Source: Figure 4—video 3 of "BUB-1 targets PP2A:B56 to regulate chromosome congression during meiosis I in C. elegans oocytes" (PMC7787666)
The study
The authors dissect fertilised C. elegans oocytes and film the first meiotic division live by spinning-disk confocal microscopy, to study the phosphatase PP2A and what determines where it is found in the cell.

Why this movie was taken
It compares a wild-type oocyte (top row) with a BUB-1 L282A,V285A oocyte (bottom row), in which two residues are changed in a short stretch of the kinase BUB-1 that resembles a binding motif (LxxIxE) for PP2A's B56 subunits. Left column: GFP::PAA-1, the only PP2A scaffold subunit (grey). Middle: mCherry::histone, marking chromosomes (grey). Right: merge, GFP green and histone magenta. Frames are registered maximum-intensity projections; the GFP panels are marked as despeckled, and both rows have the same printed intensity scaling. The printed clock runs from -40 to 260 s; zero is metaphase I, the last frame before chromosome separation is detected. Scale bar 10 µm.

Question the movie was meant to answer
Does changing these two BUB-1 residues alter where GFP::PAA-1 is found during meiosis I, and if so, where and when?

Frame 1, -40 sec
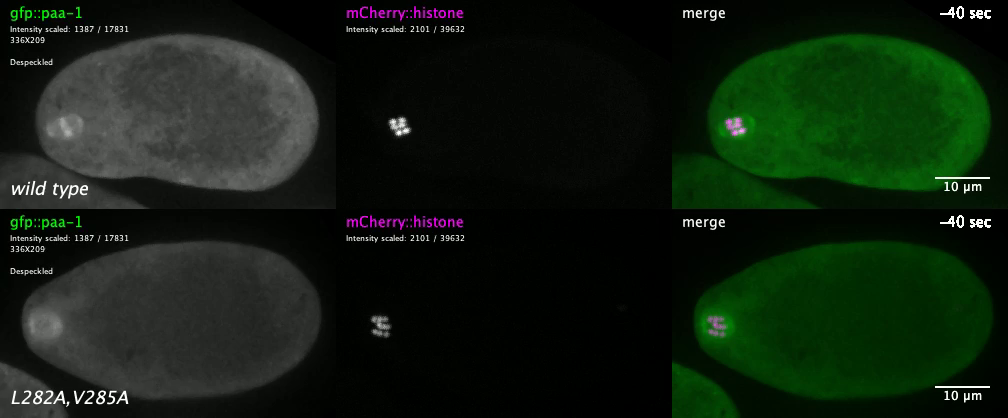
Each fertilised oocyte is preparing to halve its chromosome number. Six bivalents, each a pair of homologues joined by a crossover, line up on a small spindle built without centrosomes at one end of the cell, where half the chromosomes will later be discarded in a polar body. PP2A opposes kinases active in division. Its scaffold PAA-1 joins the catalytic subunit to a regulatory subunit such as B56, which docks on LxxIxE motifs and so helps decide where the enzyme works. In other work, BUB-1 sits at the cup-shaped kinetochores around bivalents and in the ring between homologues (PMC5684144, PMC6679583). The experiment asks whether BUB-1's motif brings PP2A there.

Both oocytes are 40 s before metaphase I, with compact, unseparated bivalents near the cortex. In wild type, PAA-1 already forms a band at about twice the cytoplasmic level, running through the middle of the bivalents where the ring would lie, inside a fainter spindle-sized zone with brighter ends. In the mutant, PAA-1 still accumulates around the spindle, but the zone is brightest at its two ends and flat across the chromosomes, without a distinct band. This suggests that recruitment to the bivalents, rather than general spindle-area enrichment, depends on the motif. The mutant's cytoplasmic PAA-1 and histone signals are also dimmer, so pattern within each cell is safer evidence than absolute brightness.

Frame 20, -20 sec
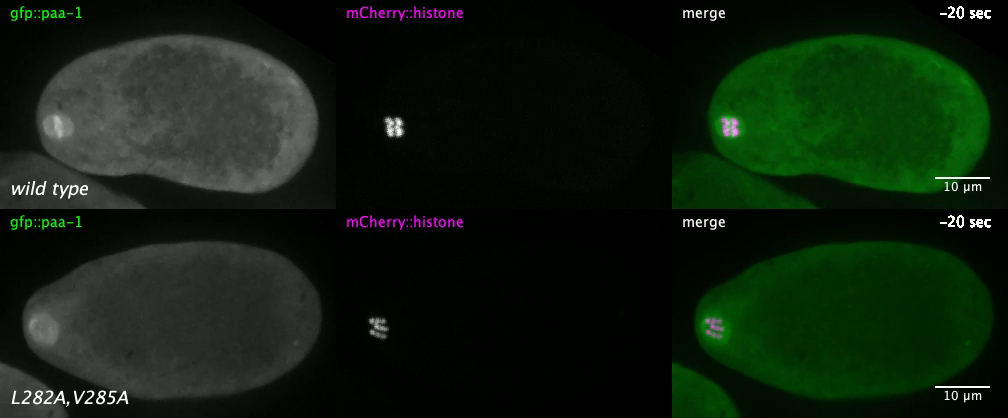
The wild-type spindle is reorganising for anaphase. Its PAA-1 zone becomes shorter and rounder as the inner pole draws toward the cortex, and the chromosomes move outward and settle into a more ordered array, with the plate now nearly square to the spindle axis. This resembles the shortening and rotation known to precede anaphase in *C. elegans* meiosis, probably driven by dynein and falling CDK activity; neither is measured here, and some apparent shortening could come from tilt in the projection.

PAA-1 remains concentrated on the wild-type bivalents as a straighter band, a little over twice the cytoplasmic level. It now lies clearly between the two rows of chromosome lobes, the level at which paired homologues meet, and it follows the bivalents as they reorient. That fits PP2A held mainly at the mid-bivalent ring rather than merely filling the spindle. The mutant bivalents also tilt slightly and look more elongated, yet its compact, rounded PAA-1 zone still shows no matching band. The early difference is therefore not just a brief delay in recruitment. By the printed clock, homologues have not yet separated in either cell.

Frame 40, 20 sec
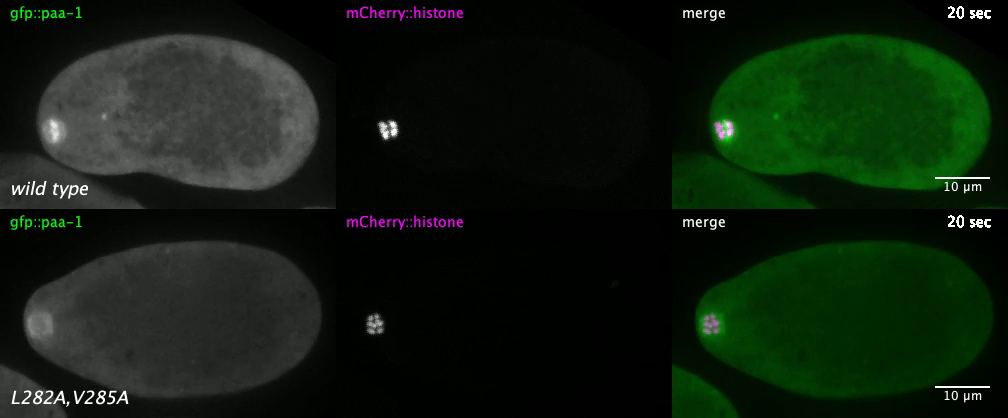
The wild-type oocyte has entered anaphase I. Its chromosomes pass through a more crowded arrangement at time zero, and by 20 s form two sets separated by a deeper, though still narrow, gap. Homologues are therefore starting to part, probably because APC/C activation has released separase to cleave the cohesin that holds them together, though neither is followed here. PAA-1 strengthens as they do so, from a little over two to nearly three times the cytoplasmic level, and its peak lies in the gap between the two sets, while the surrounding spindle zone shrinks further. PP2A is thus still accumulating between homologues as cohesion is lost, rather than leaving at anaphase onset.

The mutant's bivalents also reorient before time zero into a compact array of lobes, but two distinct sets are not yet obvious; spindle tilt or slightly later separation could explain this. PAA-1 now marks a squarer spindle outline, with a relatively dim centre where the chromosomes lie. Its edge and ends still reach just over twice the cytoplasmic level, so the motif change seems to spare spindle-periphery enrichment while still preventing strong concentration between homologues at anaphase onset.

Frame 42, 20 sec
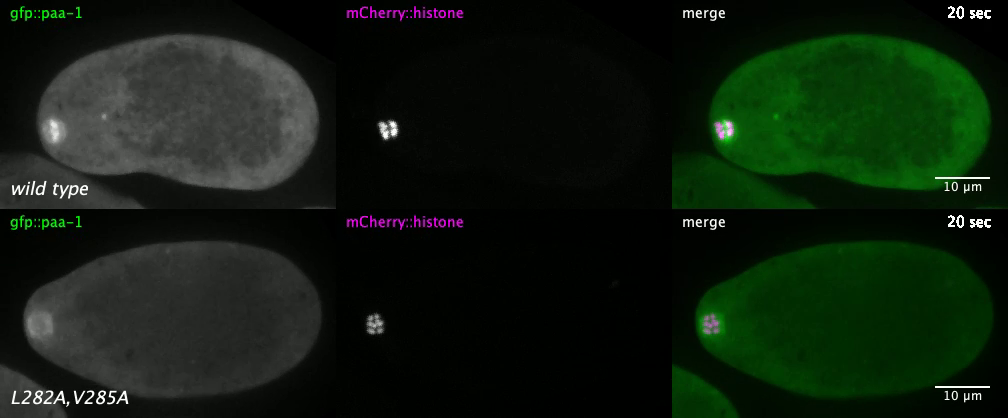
Neither oocyte advances here: the clock stays at 20 s, and the chromosomes and PAA-1 keep the same arrangement in both rows. This is the same early-anaphase moment held on screen, so it says nothing about a pause in division or about how stably PP2A is bound.

The held moment does confirm the contrast already described. Wild-type PAA-1 is brightest between the separating chromosome sets, whereas mutant PAA-1 outlines the spindle around chromosomes that lack a comparable bright patch. Because the mutant keeps this outline, its weaker signal between homologues is unlikely to reflect only a dimmer cell, and it fits loss of a BUB-1-dependent docking site. Whether PAA-1 reaches the mutant chromosomes later in anaphase has to be judged from later time points.

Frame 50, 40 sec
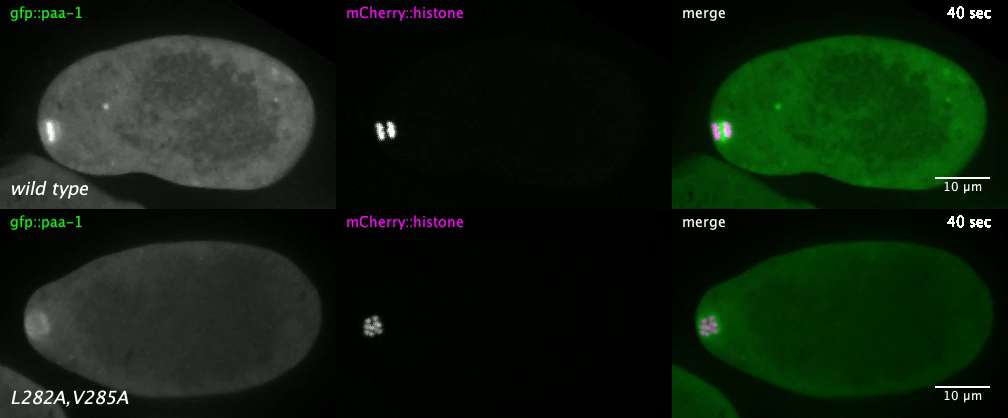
The wild-type oocyte is now pulling its homologues well apart, and PP2A is concentrating in the space between them. The chromosomes have tightened from two lumpy groups into two smooth, parallel plates about 3.7 µm apart. PAA-1 has sharpened from a patch into one intense, narrow bar in that gap, about three times the cytoplasmic level at the least, since the display clips at its brightest. In other work, BUB-1 leaves the kinetochores in early anaphase and concentrates in the stretching rings between separating homologues (PMC6679583), so PAA-1 is probably retained or recruited there with it. The surrounding spindle-sized zone has faded, consistent with a contracting spindle.

In the mutant, PAA-1 forms no such bar. Its spindle outline is softer and rounder, still about twice the cytoplasmic level, and the chromosomes remain a tilted cluster of separate lobes without two obvious plates. The motif change therefore affects early-anaphase PP2A localisation too. Viewing angle, slower separation or disorganised segregation could explain the chromosome pattern, so this cell alone does not show failed segregation.

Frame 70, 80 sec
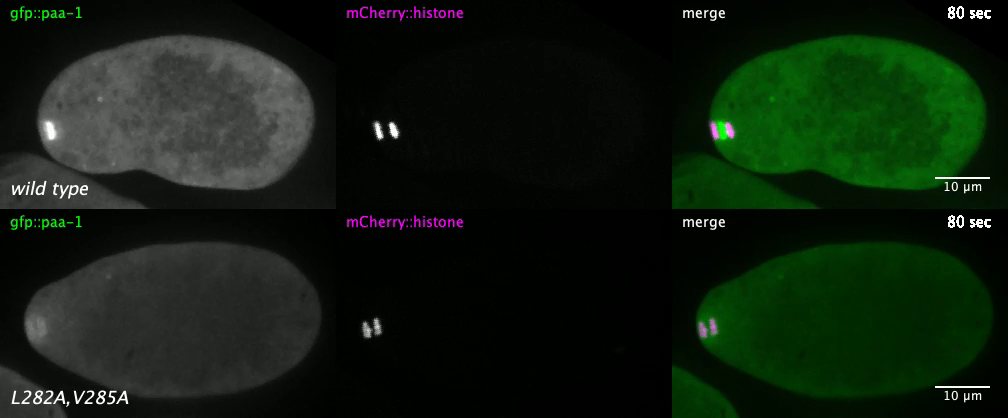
The wild-type oocyte is driving its homologues further apart, and PP2A stays in the widening space between them. The plates move from about 3.7 to 5.2 µm apart, while PAA-1 broadens from a narrow bar into a thick, bright block that fills the gap. PAA-1 therefore does not travel outward with the chromosomes as its main pool, but occupies the growing central region. In other work, microtubules assembling there push *C. elegans* meiotic chromosomes apart (PMC5684144); PAA-1 probably associates with proteins of this central spindle, although microtubules are not labelled here.

The mutant's homologues now separate too: its lobes resolve into two sets by 60 s and two parallel plates, about 3.9 µm apart, by 80 s. This weakens the idea of failed segregation, although the plates remain lumpier and closer together, through delay, altered organisation or tilt. Its PAA-1 outline contracts and, by 80 s, has become two parallel bands along the inner faces of the plates, with a slightly dimmer centre. Each band is about twice the mutant's own cytoplasmic level. PP2A is therefore still present near these chromosomes, but arranged as a pair of bands rather than one central block.

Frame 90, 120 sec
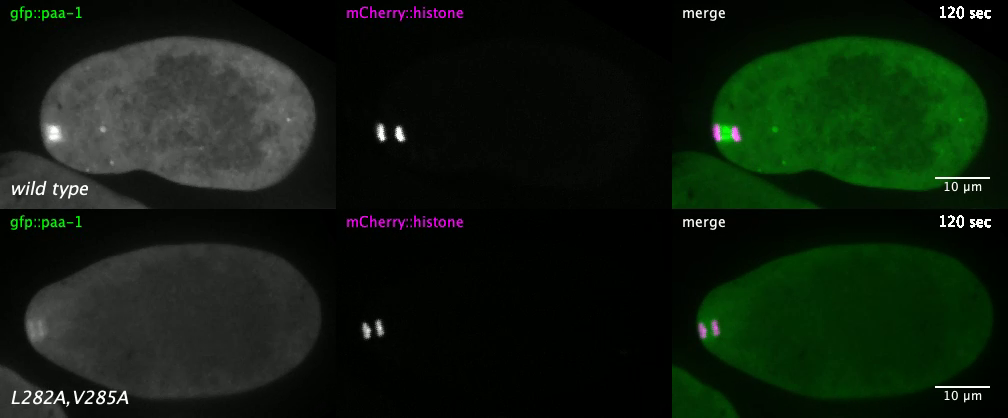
The wild-type oocyte is stretching its central pool of PP2A as the two chromosome plates move from about 5.2 to 6.5 µm apart, mainly because the inner set moves away from the cortex. The PAA-1 block stays solid and bright at 100 s, but by 120 s it is longer, slightly less intense and split into two bright rods that run between the plates, weaker toward the chromosomes. In other work, the rings left between homologues stretch into rod-like structures that hold BUB-1 during anaphase (PMC6679583), so these rods are probably that material carrying PP2A. PAA-1 is being spread along it, is partly released, or both; bleaching alone would not explain the change in shape.

The mutant's homologues also keep separating, and its two plates are now clearer although still closer together, about 4.5 µm apart. This supports slower or altered segregation rather than failure, within the limits of one projected cell. Its PAA-1 keeps the two bands on the inner faces of the plates, at just over twice the cytoplasmic level, with no bright central block. Motif-independent PAA-1 thus persists near the chromosomes, but it has not replaced the missing central pool by 120 s.

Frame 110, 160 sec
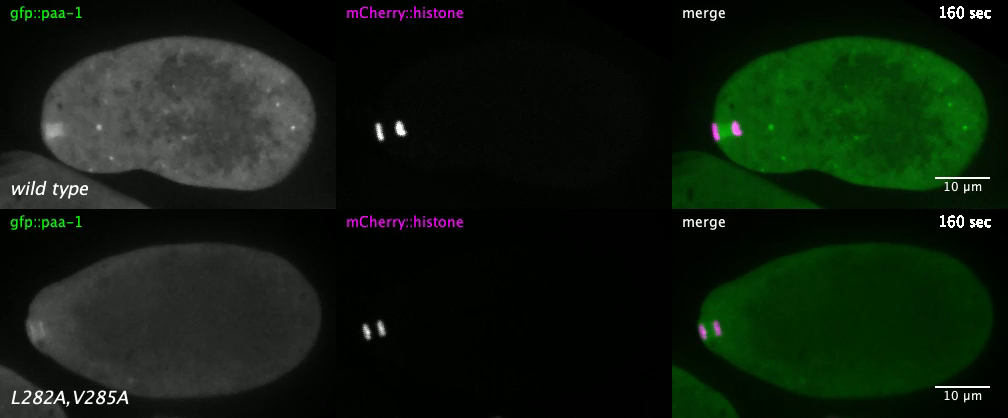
The wild-type oocyte is dispersing the PP2A it had concentrated between its homologues, while the chromosomes move only slightly further apart, from about 6.5 to 7.4 µm. The PAA-1 block is dimmer and patchier at 140 s, and by 160 s is a fairly even zone just under twice the cytoplasmic level, down from about three times. The cytoplasm keeps its brightness and the gap grows only a little, so neither bleaching nor stretching readily explains the loss. Of the options raised at 120 s, this favours net release. In other work, BUB-1 itself becomes diffuse and leaves the spindle in late anaphase (PMC6679583), so loss of the docking protein is a likely cause, though it is not followed here. Strong central PP2A is thus a feature of early and mid anaphase, and the chromosomes stay apart as it declines.

The mutant's plates also separate slightly more, to about 5.1 µm, but remain closer together. Its PAA-1 keeps both inner-face bands, still about twice its cytoplasmic level, with no central block. Relative to their own cytoplasm, the two genotypes now hold similar amounts near the chromosomes, because wild type has lost its central pool, not because the mutant has gained one.

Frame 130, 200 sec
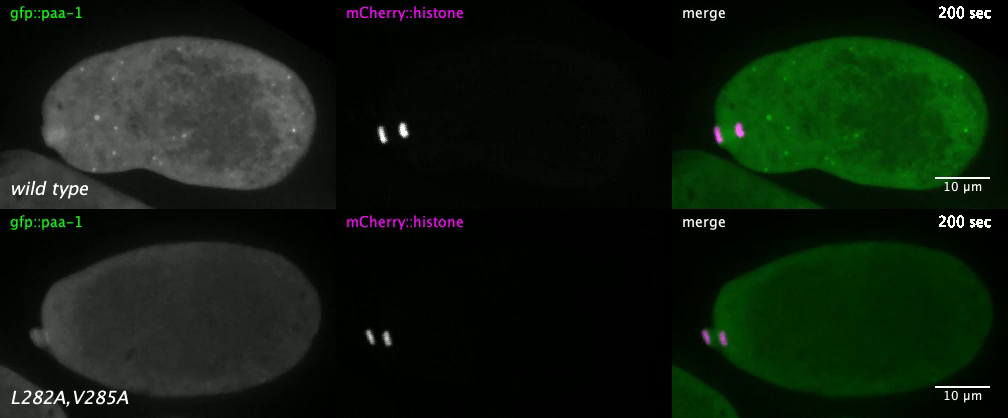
Both oocytes are beginning to shape a polar body, the small cell that will carry away the outer chromosome set. In the mutant, the cortex starts to bulge over the spindle by 180 s. By 200 s it has formed a distinct bud around the outer set, with the inner set near its base. The wild-type cortex makes only a shallow bulge. In other work, a contractile ring within an actively contracting actomyosin cortex shapes and pinches off the polar body (PMC10569601); neither is labelled here, and extrusion is not complete.

Wild-type PAA-1 between the chromosomes sinks to about 1.4 times the cytoplasmic level, leaving a faint rounded zone at the bulge, so its release continues. The mutant now loses PAA-1 as well: its two bands are still distinct at 180 s, but by 200 s they have dropped sharply, leaving diffuse signal in the bud and a short band beside the inner set. The mutant's local pool therefore also ends in late anaphase, somewhat later than wild type's. The wild-type chromosome gap hardly changes, while the mutant's widens by about 0.8 µm but remains smaller. The mutant's prominent bud argues against a simple overall delay, although viewing angle could exaggerate the difference. Budding can evidently begin without the earlier strong central PP2A pool.

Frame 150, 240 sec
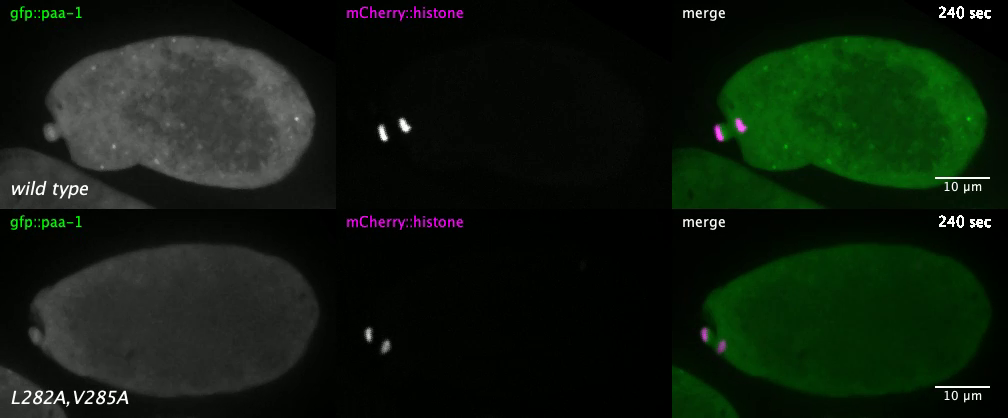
The wild-type oocyte is now packaging its outer chromosome set into a polar body. The shallow bulge becomes a distinct bud by 220 s, and by 240 s it is a small rounded body on a narrow neck. The nearby cortex sits further back relative to the chromosomes, whose spacing grows only from about 7.6 to 8.1 µm, so cortical remodelling rather than further chromosome separation dominates here. Constriction by an actomyosin ring is the probable cause, but whether the neck has closed cannot be judged.

The mutant keeps its bud, now nestled in a cortical notch, with one chromosome set inside and the other in the oocyte. The pair turns obliquely and its gap widens from about 5.9 to 7.3 µm, nearly catching up with wild type. The mutant's smaller gap earlier in anaphase was therefore largely a delay, or was exaggerated by tilt. Wild-type budding has likewise caught up within about 20–40 s, making the mutant's lead at 200 s a modest timing difference.

The last wild-type PAA-1 zone between the chromosomes fades into the cytoplasm, leaving signal in the bud; the mutant also retains PAA-1 mainly in its bud. Neither cell rebuilds a central pool, so the motif-dependent difference remains confined to metaphase through mid anaphase.

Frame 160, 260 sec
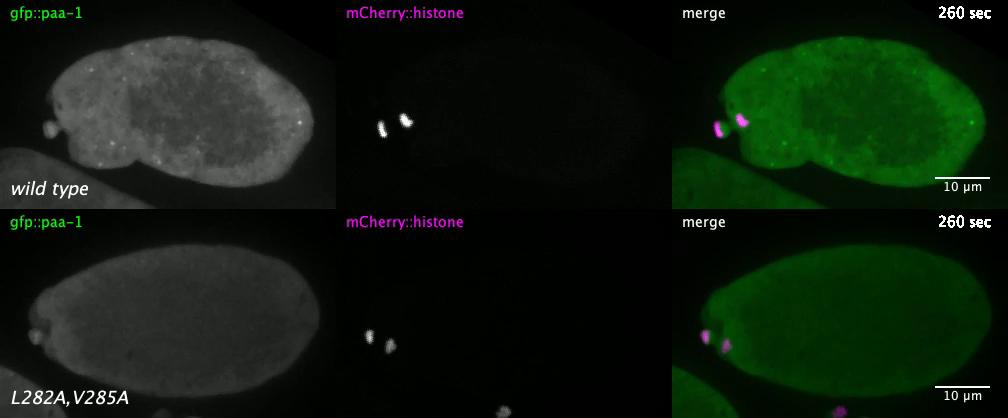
Both oocytes keep their outer chromosome set in a polar-body bud as the movie ends. The inner set stays in the oocyte and moves slightly deeper in each cell, so the gaps widen a little, to about 8.9 µm in wild type and 7.8 µm in the mutant. The mutant's bud looks rounder and more distinct from the notched cortex, consistent with continued constriction, but complete closure still cannot be judged in either cell. The histone spot appearing below the mutant lies outside this oocyte, probably in a neighbour, and is not a lost chromosome.

The wild-type cortex becomes more undulating. In other work, contraction of the actomyosin cortex makes shallow ingressions all over the oocyte during polar body extrusion (PMC10569601), so the mutant's smoother outline is more likely to be variation between cells than a known effect of the motif.

PAA-1 remains in the buds without rebuilding a central pool in either genotype. In this pair, changing the BUB-1 motif removes the strong PP2A pool at the mid-bivalents and then between homologues through mid anaphase, yet homologues separate and a bud forms. That fits BUB-1 docking PP2A, although binding, chromosome-number accuracy and BUB-1 abundance are not measured here.

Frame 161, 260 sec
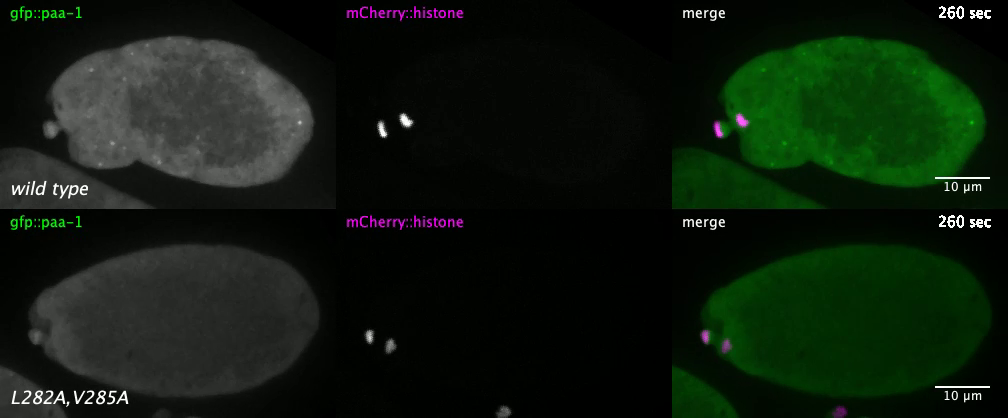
Neither oocyte advances here: the clock stays at 260 s, and the chromosomes, polar-body buds and PAA-1 are unchanged in both rows. This is the final moment held on screen, so it says nothing about whether division has paused, whether the bud necks have closed or whether PP2A has reached a stable distribution.

The held moment shows the two genotypes ending in a similar state. Each has one chromosome set in the bud and one just inside the oocyte, with no PAA-1 concentrated between them. An observer seeing only this endpoint would miss the motif's effect, which was on where PP2A accumulated from metaphase to mid anaphase. The wild-type cytoplasm is still brighter for PAA-1, but that difference was present from the start and could reflect expression or imaging depth, so it is not evidence of altered targeting.

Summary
Meiosis I halves the oocyte's chromosome number: an acentrosomal spindle separates homologues, and one set leaves in a polar body. PP2A opposes division kinases, and where its scaffold PAA-1 gathers suggests where it acts. From -40 to -20 s, wild-type PAA-1 forms a band through the middle of the bivalents within a fainter spindle zone. As homologues part at 20 s it strengthens between them, becomes a bar at 40 s (at least three times the cytoplasmic level), a block by 80 s and two stretched rods at 120 s, then disperses by about 160 s. This matches the path of BUB-1 in other work, from mid-bivalent ring to stretched ring to loss from the spindle (PMC6679583); BUB-1 is not imaged here.

The mutant's PAA-1 instead fills or outlines the spindle at about twice the cytoplasmic level, then from 80 s forms two bands on the inner faces of the chromosome plates, which last until about 180 s. Its homologues still separate, with two sets clear by 60–80 s. Polar-body buds appear in the mutant by 180–200 s and in wild type by 220 s. Both oocytes end at 260 s with one chromosome set in the bud and one inside; whether the buds have closed is unclear.

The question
Yes. Changing the two residues removes PAA-1's concentration at the mid-bivalents before anaphase (-40 and -20 s) and between separating homologues (20 to about 140 s), while largely sparing spindle-area enrichment and leaving a paired pool beside the plates. By 160 s the two cells hold similar levels near the chromosomes relative to their cytoplasm, because wild type loses its central pool. The movie answers where and when clearly for this pair; 40 to 120 s show it best. A second mutant cell in a companion film from the same study, followed to 80 s, also lacks the central bar and shows two bands. The mechanism is answered only partly: the mutant is dimmer overall, although dimness does not explain its different pattern. Loss of B56 docking fits, but reduced BUB-1 recruitment or abundance is not excluded.

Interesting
1. Wild-type cytoplasm gains bright PAA-1 puncta, from one obvious spot at 0–20 s to many by 200 s; the dimmer mutant shows few. They could be PP2A assemblies, vesicles or autofluorescent granules. The increase is clear, but its identity is uncertain. Puncta also appear in a companion film's oocyte that lacks any strong chromosomal PAA-1, probably the BUB-1-depleted one (its printed label is ambiguous), so they probably do not depend on this docking. Test with untagged oocytes, organelle markers and matched expression.

2. Mutant plates are closer together in mid anaphase (about 4.5 against 6.5 µm at 120 s) but nearly catch up by 260 s (7.8 against 8.9 µm), while its bud forms earlier. PP2A might influence separation speed independently of budding, but confidence is low: the second mutant cell separates its homologues as fast as its wild-type partner, so tilt or cell-to-cell variation may explain the lag. Measure three-dimensional distances and bud timing in many oocytes.

3. Mutant PAA-1 moves from the spindle periphery to two inner-face bands between 60 and 80 s. The pattern is clear and recurs in the second mutant cell; its cause is not. In other work, CLASP (CLS-2) forms two stripes on these same inner faces while BUB-1 lies between them (PMC5684144), so a different central-spindle protein may hold this pool. The probable BUB-1-depleted oocyte keeps a faint spindle outline but shows no bands, so they may still need BUB-1 in some other way. Test by imaging the B56 subunits and CLS-2 in the mutant and by depleting each candidate.

